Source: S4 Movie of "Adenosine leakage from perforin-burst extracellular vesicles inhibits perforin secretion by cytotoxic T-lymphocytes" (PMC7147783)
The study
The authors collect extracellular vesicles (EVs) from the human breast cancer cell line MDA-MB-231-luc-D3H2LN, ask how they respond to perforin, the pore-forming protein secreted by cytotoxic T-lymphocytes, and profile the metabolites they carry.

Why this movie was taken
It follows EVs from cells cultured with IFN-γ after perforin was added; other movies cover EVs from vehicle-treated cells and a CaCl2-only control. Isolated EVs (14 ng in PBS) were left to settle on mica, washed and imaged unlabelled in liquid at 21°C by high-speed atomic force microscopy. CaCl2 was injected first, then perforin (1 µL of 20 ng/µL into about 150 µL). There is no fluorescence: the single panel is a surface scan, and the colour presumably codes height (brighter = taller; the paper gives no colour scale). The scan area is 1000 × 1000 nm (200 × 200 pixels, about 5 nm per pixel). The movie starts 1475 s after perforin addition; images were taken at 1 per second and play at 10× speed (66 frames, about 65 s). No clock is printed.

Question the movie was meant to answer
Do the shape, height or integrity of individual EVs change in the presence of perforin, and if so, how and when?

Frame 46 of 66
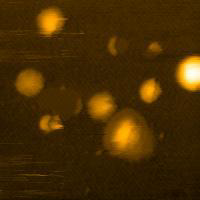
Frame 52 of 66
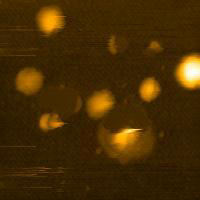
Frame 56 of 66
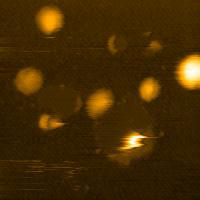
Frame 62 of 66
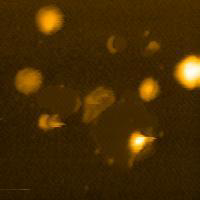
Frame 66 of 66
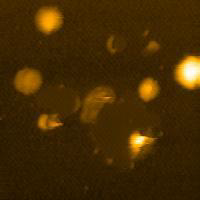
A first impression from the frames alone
Contact-linked failure: rupture of one vesicle reshapes, then deflates, its touching neighbour. Seen: the neighbour is round until frame 49. It becomes oval without losing height as the largest vesicle opens (frames 51-54). It sinks by nearly half from about frame 56 to 59, and ends as a low crescent curved around the sheet (frames 64-66). The small dome on the other side, which does not touch the largest vesicle, stays intact. Inference: tension or adhesion at a shared contact, or bilayer spreading under the neighbour, passed damage from one vesicle to the next. The delay of about 5 s between reshaping and height loss suggests strain or a growing leak rather than simultaneous bursting. If real, perforin damage to one vesicle in a cluster could kill untouched neighbours. With a single pair, coincidence and tip damage remain possible.

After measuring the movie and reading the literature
A bursting vesicle deforms and opens its neighbour
In one of five vesicles lying close to a bursting one, the neighbour was squeezed oval within about a second of the burst, lost height about six seconds later and then opened into the spreading membrane; why this one failed promptly and the other four did not is untested.

The question is whether a burst in one perforin-exposed vesicle can damage the one beside it. A contact rule fails: across S2, S3 and this movie, one of five vesicles close to a rupture failed promptly. There is no rupture without perforin and no membrane label, so cause and perforin specificity are untested.

What is seen in this one pair is clear. For 49 frames the neighbour is round against the largest vesicle. The large vesicle begins to open in frame 50 on rows level with the contact, while the neighbour is still normal. One frame later the neighbour is oval (aspect 1.22, then 1.29-1.35, from 1.075 ± 0.017), with its facing edge pulled back and no loss of height or core area. After frame 56 it drops: 92, 78, 64, 56 grey in frames 56-59, then 51-58. Three reference domes do not change in this way, so drift and display scaling are excluded.

S5 Movie overlaps exactly (its frame 1 is S4 frame 48) and shows the outcome. The crescent thins from the sheet side and fragments by S5 frames 40-45; its footprint becomes sheet. The neighbour opened rather than merely deflating.

Timing and geometry favour a push by the spreading membrane (about 60%). That the sheet is a bilayer, and that lipids mixed, is inference.

The contrary evidence is substantial. The gap between the sheet and the right dome filled by frames 52-56, yet that dome survived to about S5 frame 140 without moving. The left dome sat against an older patch throughout. In S3 the right neighbour already adjoined the bursting vesicle and stayed tall for the frames left; its shape may have changed slightly, but segmentation there is unsafe. The S3 left neighbour kept its shape to frame 478, and the S2 second vesicle opened only about 147 frames later. The neighbour here had also been sinking by about 14% before the rupture, so it may have been weakened already. Streaks at the contact rows leave tip damage possible.

The paper shows the event in S2A Fig, with the neighbour low at 1537 s, but the passages read do not discuss it. The nearest opened paper, PMC9097520, describes vesicles rupturing into patches and patch edges merging on solids; edge-assisted rupture is recalled background. What remains new is one well-resolved EV pair. Its use is mainly a caution: in crowded fields on mica, bursts need not be independent perforin hits.

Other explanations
1. Pre-weakened neighbour (perforin leak or other), alone or finished off by the push: about 50% as contributor. For: it alone of four domes clearly sank before rupture (about 14% in 49 frames), and other abutting or reached vesicles survived. Against as sole cause: reshaping locked to the rupture within one frame.
2. Scanning-tip damage: about 20% as main cause of the neighbour's failure, higher as trigger of the first rupture. For: streaks at the contact rows in frame 50 and across the neighbour in frame 51, row ~102. Against: deformation along the line of centres, lasting 6 frames; reference domes scanned equally stay stable.
3. Coincident independent bursting: about 15% for the height loss, under 5% for the reshaping. For: the isolated top dome failed about 90 frames later (S5 140-141), and the S2 second EV failed late. Against: timing and geometry.
4. Drift or display artefact: under 2%.
5. Perforin-specific spread: cannot tell.
The percentages are judgements; 1 can hold together with the best explanation.

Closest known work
Nearest opened, other than the source: PMC9097520 (passages). Same: vesicles rupture on a solid into patches, adjacent patch edges may merge, and a vesicle between patches cannot unfold fully. Differs: giant lipid/polymer vesicles, no EVs, no perforin; no passage retrieved shows a rupture deforming an intact neighbour. Left as new: a frame-by-frame HS-AFM view of one EV pair showing squeeze, delay, then opening.
PMC7147783 (source, opened): pictures the event in S2A Fig without comment.
PMC3588056 (opened): bilayers on mica; retrieved passages do not describe neighbour-induced rupture.
PMC2680641 (abstract only): liposome rupture on silica.
PMC1861791 and PMC7896033: unavailable.
Kataoka-Hamai & Yamazaki 2015, 'Induced Rupture of Vesicles Adsorbed on Glass by Pore Formation at the Surface-Bilayer Interface' (reference title seen in a check, not read) may be nearer. That neighbours and bilayer edges promote rupture is recalled background, not tested. No EV/perforin case appeared in searches 24-26, 29-32, 38.

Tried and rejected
- Drift or display change as cause: rejected with three reference domes.
- Grey-14 segmentation merged neighbour and large vesicle and gave false orientation before rupture; replaced by a grey-40 core.
- Right dome as untouched control: rejected.
- 'Contact kills': rejected, 1 of 5. S3 left kept aspect 1.06-1.14 and its height from rupture to frame 478; the S2 second EV kept shape and height from frame 34 to 179, then opened at 180-181.
- 'Abutment before rupture marks the one that fails': not upheld, see S3 right.
- S3 right, ambiguous: aspect was 1.02-1.25 to frame 473, then 1.19-1.40 in 474-478 with a turned axis, height unchanged. This could be weak reshaping, but the burst EV's rim was piled against it and a third EV adjoins it, so segmentation is unsafe; not counted as a repeat.
- S3 frames 479-480: oval left neighbour coincides with a jump of the whole field and reverses by 481; scan artefact. S3 tracking of the burst EV jumped to another EV after frame ~470; not used.
- Absolute nm heights not derived.

